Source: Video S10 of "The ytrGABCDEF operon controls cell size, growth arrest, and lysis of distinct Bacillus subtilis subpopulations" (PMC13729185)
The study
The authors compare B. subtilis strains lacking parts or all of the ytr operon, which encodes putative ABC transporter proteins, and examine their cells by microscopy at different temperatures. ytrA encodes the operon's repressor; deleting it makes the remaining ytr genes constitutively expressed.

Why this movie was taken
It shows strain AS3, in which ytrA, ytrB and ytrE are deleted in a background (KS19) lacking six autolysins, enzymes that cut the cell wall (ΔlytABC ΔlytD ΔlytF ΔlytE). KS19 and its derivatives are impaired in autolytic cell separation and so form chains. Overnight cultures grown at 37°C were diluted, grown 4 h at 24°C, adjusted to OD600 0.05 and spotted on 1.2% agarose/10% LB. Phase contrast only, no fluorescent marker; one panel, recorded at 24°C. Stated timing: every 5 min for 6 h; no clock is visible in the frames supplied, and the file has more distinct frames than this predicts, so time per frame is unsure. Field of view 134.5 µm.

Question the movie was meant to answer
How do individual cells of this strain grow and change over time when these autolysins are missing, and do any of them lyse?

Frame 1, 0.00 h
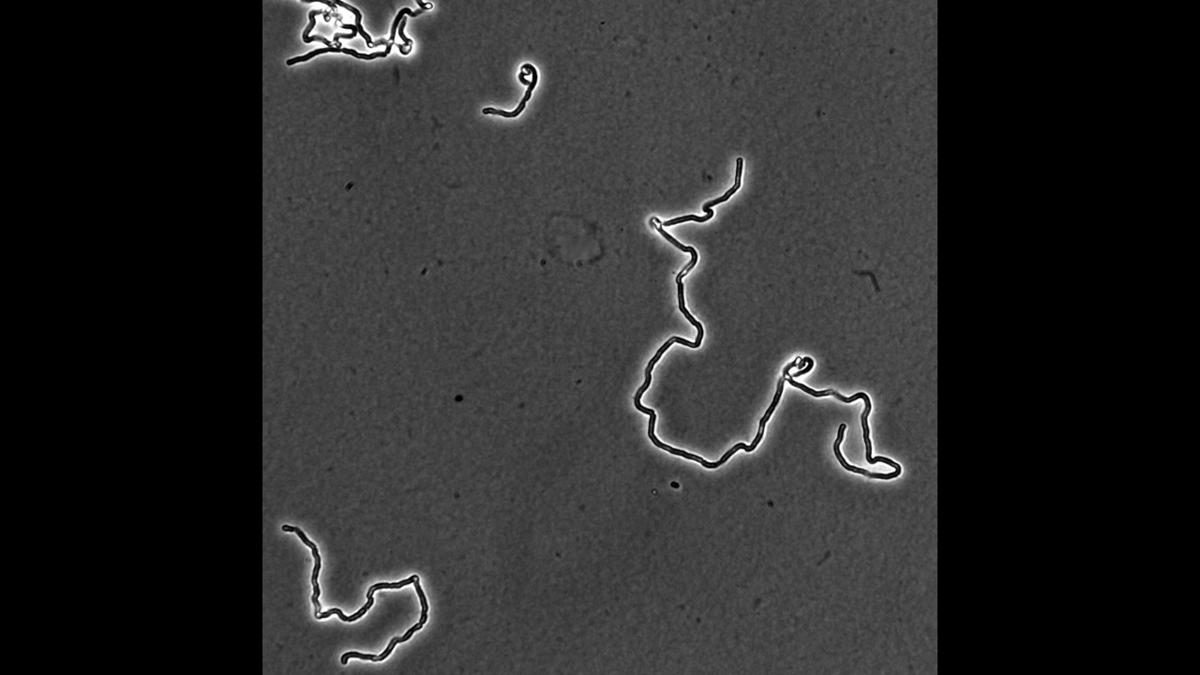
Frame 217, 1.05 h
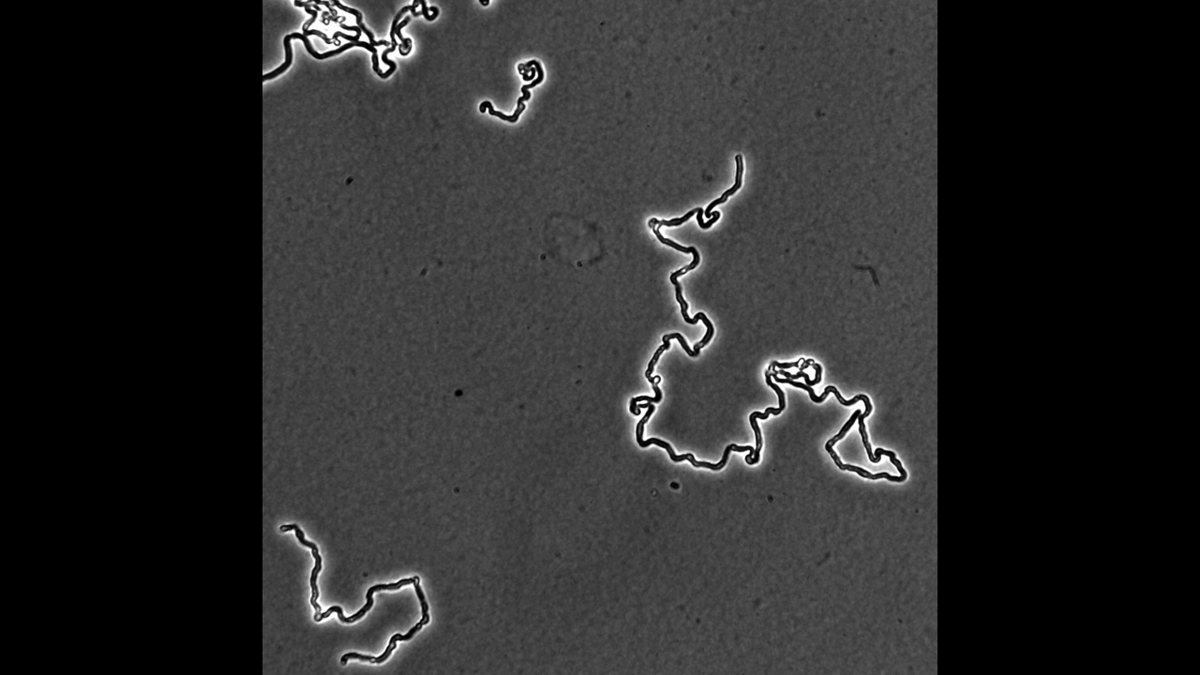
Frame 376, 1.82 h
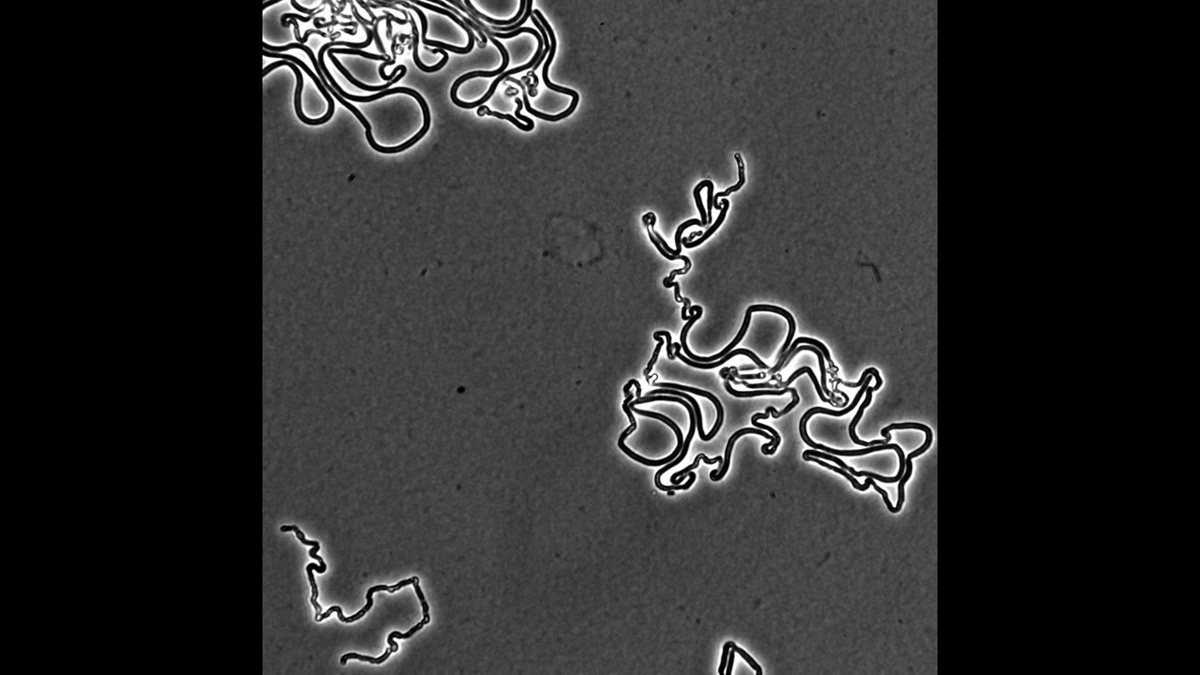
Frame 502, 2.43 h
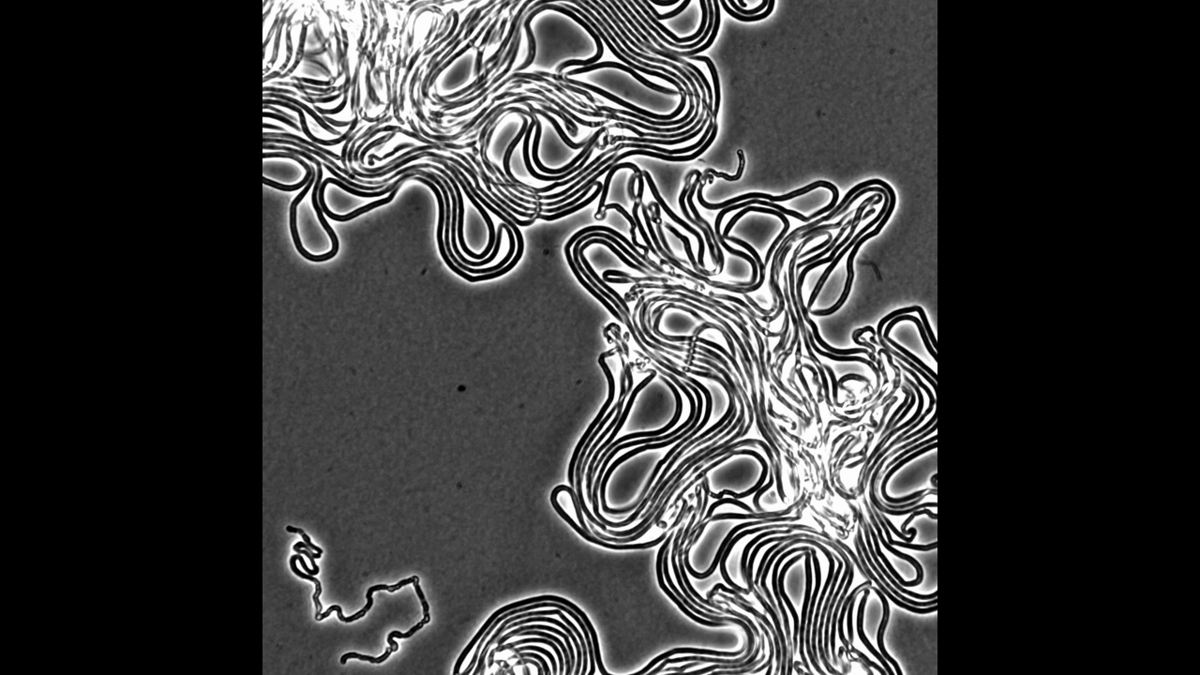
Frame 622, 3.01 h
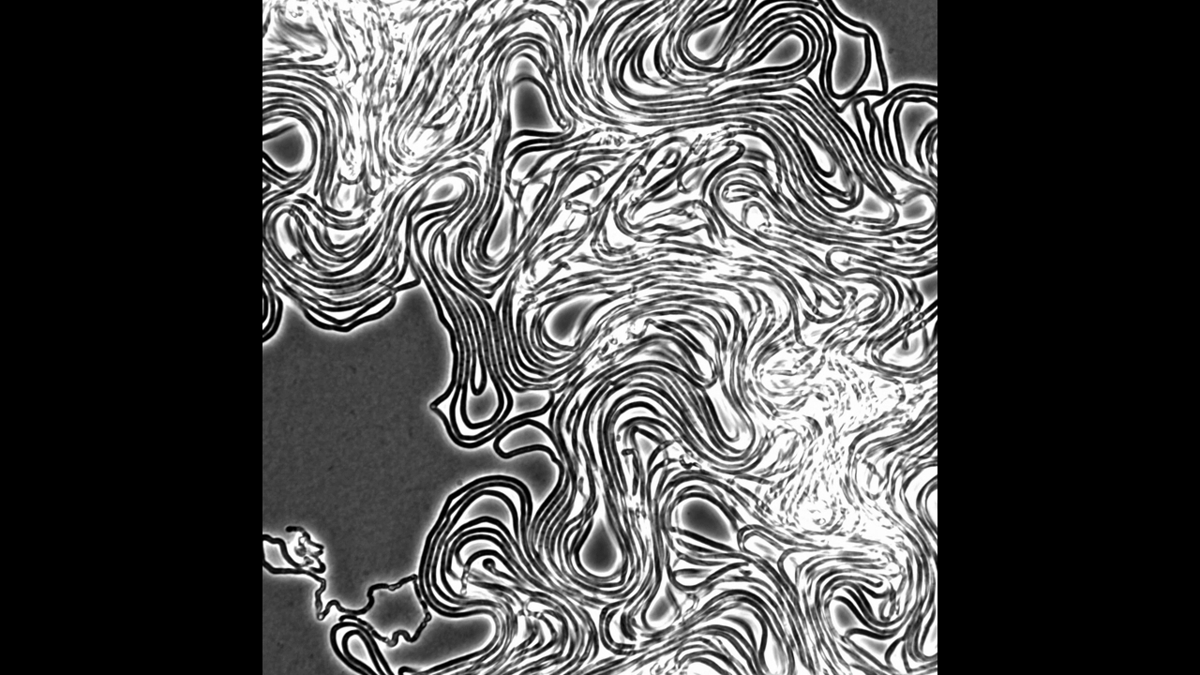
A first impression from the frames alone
Buckling switches from fine waves to broad smooth loops while growth speeds up. Seen: up to about 1.0 h the chain buckles into short waves and kinks. From about 1.4 h the actively growing stretches form long, smooth, darker and apparently thicker loops. Established: for a rod growing against friction, faster growth should favour shorter buckling wavelengths if stiffness and drag stay constant. Inference: the growing cells probably became stiffer (wider cells, thicker or remodelled wall, fewer flexible septa because division lags elongation), or drag on the agarose fell (surface liquid or surfactant). The notes describe smooth and beaded stretches but not this mismatch, which could report a change in wall mechanics or septum spacing in cells lacking these autolysins.

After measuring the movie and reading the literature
Loops grow while crinkled stretches stand still
In one chain of bacteria that cannot separate, the three stretches measured that opened into broad loops were growing, while the two crinkled stretches measured beside them were not getting longer; why the loops are broad is not known.

What this movie cannot settle comes first: why the loops are broad. There is no septum dye, no measure of adhesion or stiffness, and no KS19 movie. The one mechanism I could test, that arrested cells position the folds, was not supported. In the bottom-left chain sharp bends lay no nearer to pale cells than chance in 0 of 3 frames, and pale cells were no denser there than in the loops.

What is seen is narrower. The first reader described one chain passing from fine kinks to broad dark loops. Following marked stretches shows two fates side by side in that chain. Three of three loops measured elongate, one from 6.3 to 26.1 um; zero of two crinkled neighbours elongate (15.0 to 14.0 and 9.7 to 8.9 um). In the loops, sharp bends become sparser, 1.9 to 0.4 per 10 um in two and 1.4 to 0.7 in the third, because their number stays at zero to two while length multiplies. The crinkles that remain are thus old shapes kept by stretches that stopped lengthening. Averages hide this: mean curvature barely differs between loops and crinkled stretches, and tight bends persist within two loops.

The loops do not thicken (0 of 3). One crinkled neighbour thins from about 1.15 to 1.08 um, which makes the loops look thicker by contrast. Darkening is clear in two loops and weak in the third.

One of the four growing stretches measured behaves otherwise. In the bottom-left chain, between ends 9-10 um apart, it folds into tight zigzags and gains bends. This happens on the same pad at overlapping times, so neither excess length alone nor a pad-wide fall in friction explains the broad loops. Speed is not a good account either: loop A was already a smooth arc when it was doubling about as slowly as the zigzag stretch, although that is a single comparison.

The time axis needs correcting. About 289 distinct images at 5 min make 24 h, and growth rates agree with the wild-type and ytrABE movies only on that clock.

Much is familiar. Friction-driven buckling and growing loops in chaining B. subtilis are published, with a buckling length not significantly changed by growth rate, which weakens the reader's premise. The source paper reports growth-arrested small cells and their survival in AS3; its autolysin-mutant figures S15-S18 are single images of kinked chains. What remains is a modest, single-chain description. A membrane dye on KS19 and AS3 chains with cell-by-cell growth would test it.

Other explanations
1) Arrested or pale cells place the folds (about 10%, my earlier favourite). Test run and not supported: bends are not closer to pale cells than chance in the bottom-left chain, 0 of 3 frames. Few bends, low power.
2) Local adhesion or drag differs (about 20%). For: loop A swings out while the bottom-left stretch stays folded. Untested: no drag or adhesion measure. A pad-wide fall is unlikely, because both shapes form at overlapping times.
3) Growing cells became thicker and stiffer (about 10%). Against: 0 of 3 loops thicken. For: they are ~11% wider than arrested S. Wall stiffness itself cannot be measured here.
4) Fewer septa (about 10%). Not testable, no membrane dye.
5) Faster growth itself gives broad curves. Weak: at a comparable doubling (A ~185 min over frames 217-283 against ~180 min in the bottom-left, frames 322-424) A was already a smooth arc (mean curvature 0.30 to 0.21 against 0.47 to 0.76). One pair only; end error 1-2 um.
The reader's premise (faster growth gives shorter waves) holds for viscous drag; PMC6533293 reports that growth rate did not significantly change the critical buckling length in chaining B. subtilis on agarose.
Optical artefact: lengths and shapes are safe; halo, crowding and near-black clipping bias width and darkness.

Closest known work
Nearest: PMC6533293 (opened, passages): chaining B. subtilis 168 on agarose at 21 C buckles locally through friction and forms growing loops; critical length not significantly changed by growth rate. Left as new: within one autolysin-deficient chain, 3 loops elongate beside 2 stretches that do not, and one growing stretch elsewhere folds tightly instead.
PMC4403855 (opened, passages): undulations become folds and expanding loops in bundles at colony edges; longer or stiffer cells fold less.
PMC10653849 (opened, passages): a 40-hydrolase mutant makes long chains, 3% wider than wild type; the passages read do not treat buckling.
PMC13729185 (source): growth-arrested small cells beside growing siblings.
PMC11178357 (title and abstract only): self-buckling of gliding cyanobacteria.

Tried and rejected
Rejected claim: arrested cells act as fold boundaries (a check does not support it). Withdrawn: 'loops are evenly dark, the zigzag stretch is interrupted by pale cells'; counted pale cells do not differ. Withdrawn: 'faster stretches make broader curves', because A was smooth while growing slowly.
Rejected measurements: width estimator with too narrow a window; thresholded width failing on pale cores; automatic traces of the bottom-left arm at frames 424 and 502, replaced by hand-clicked centrelines whose smoothing differs; a check trace at frame 376 shortcuts a fold, so its bend count is approximate. Field-wide width-curvature correlation gave nothing (rho -0.09 to 0.17) but is confounded by halo. Correction: the early +15% (122 to 141 um, frames 1-142) refers to a traced part of the chain.

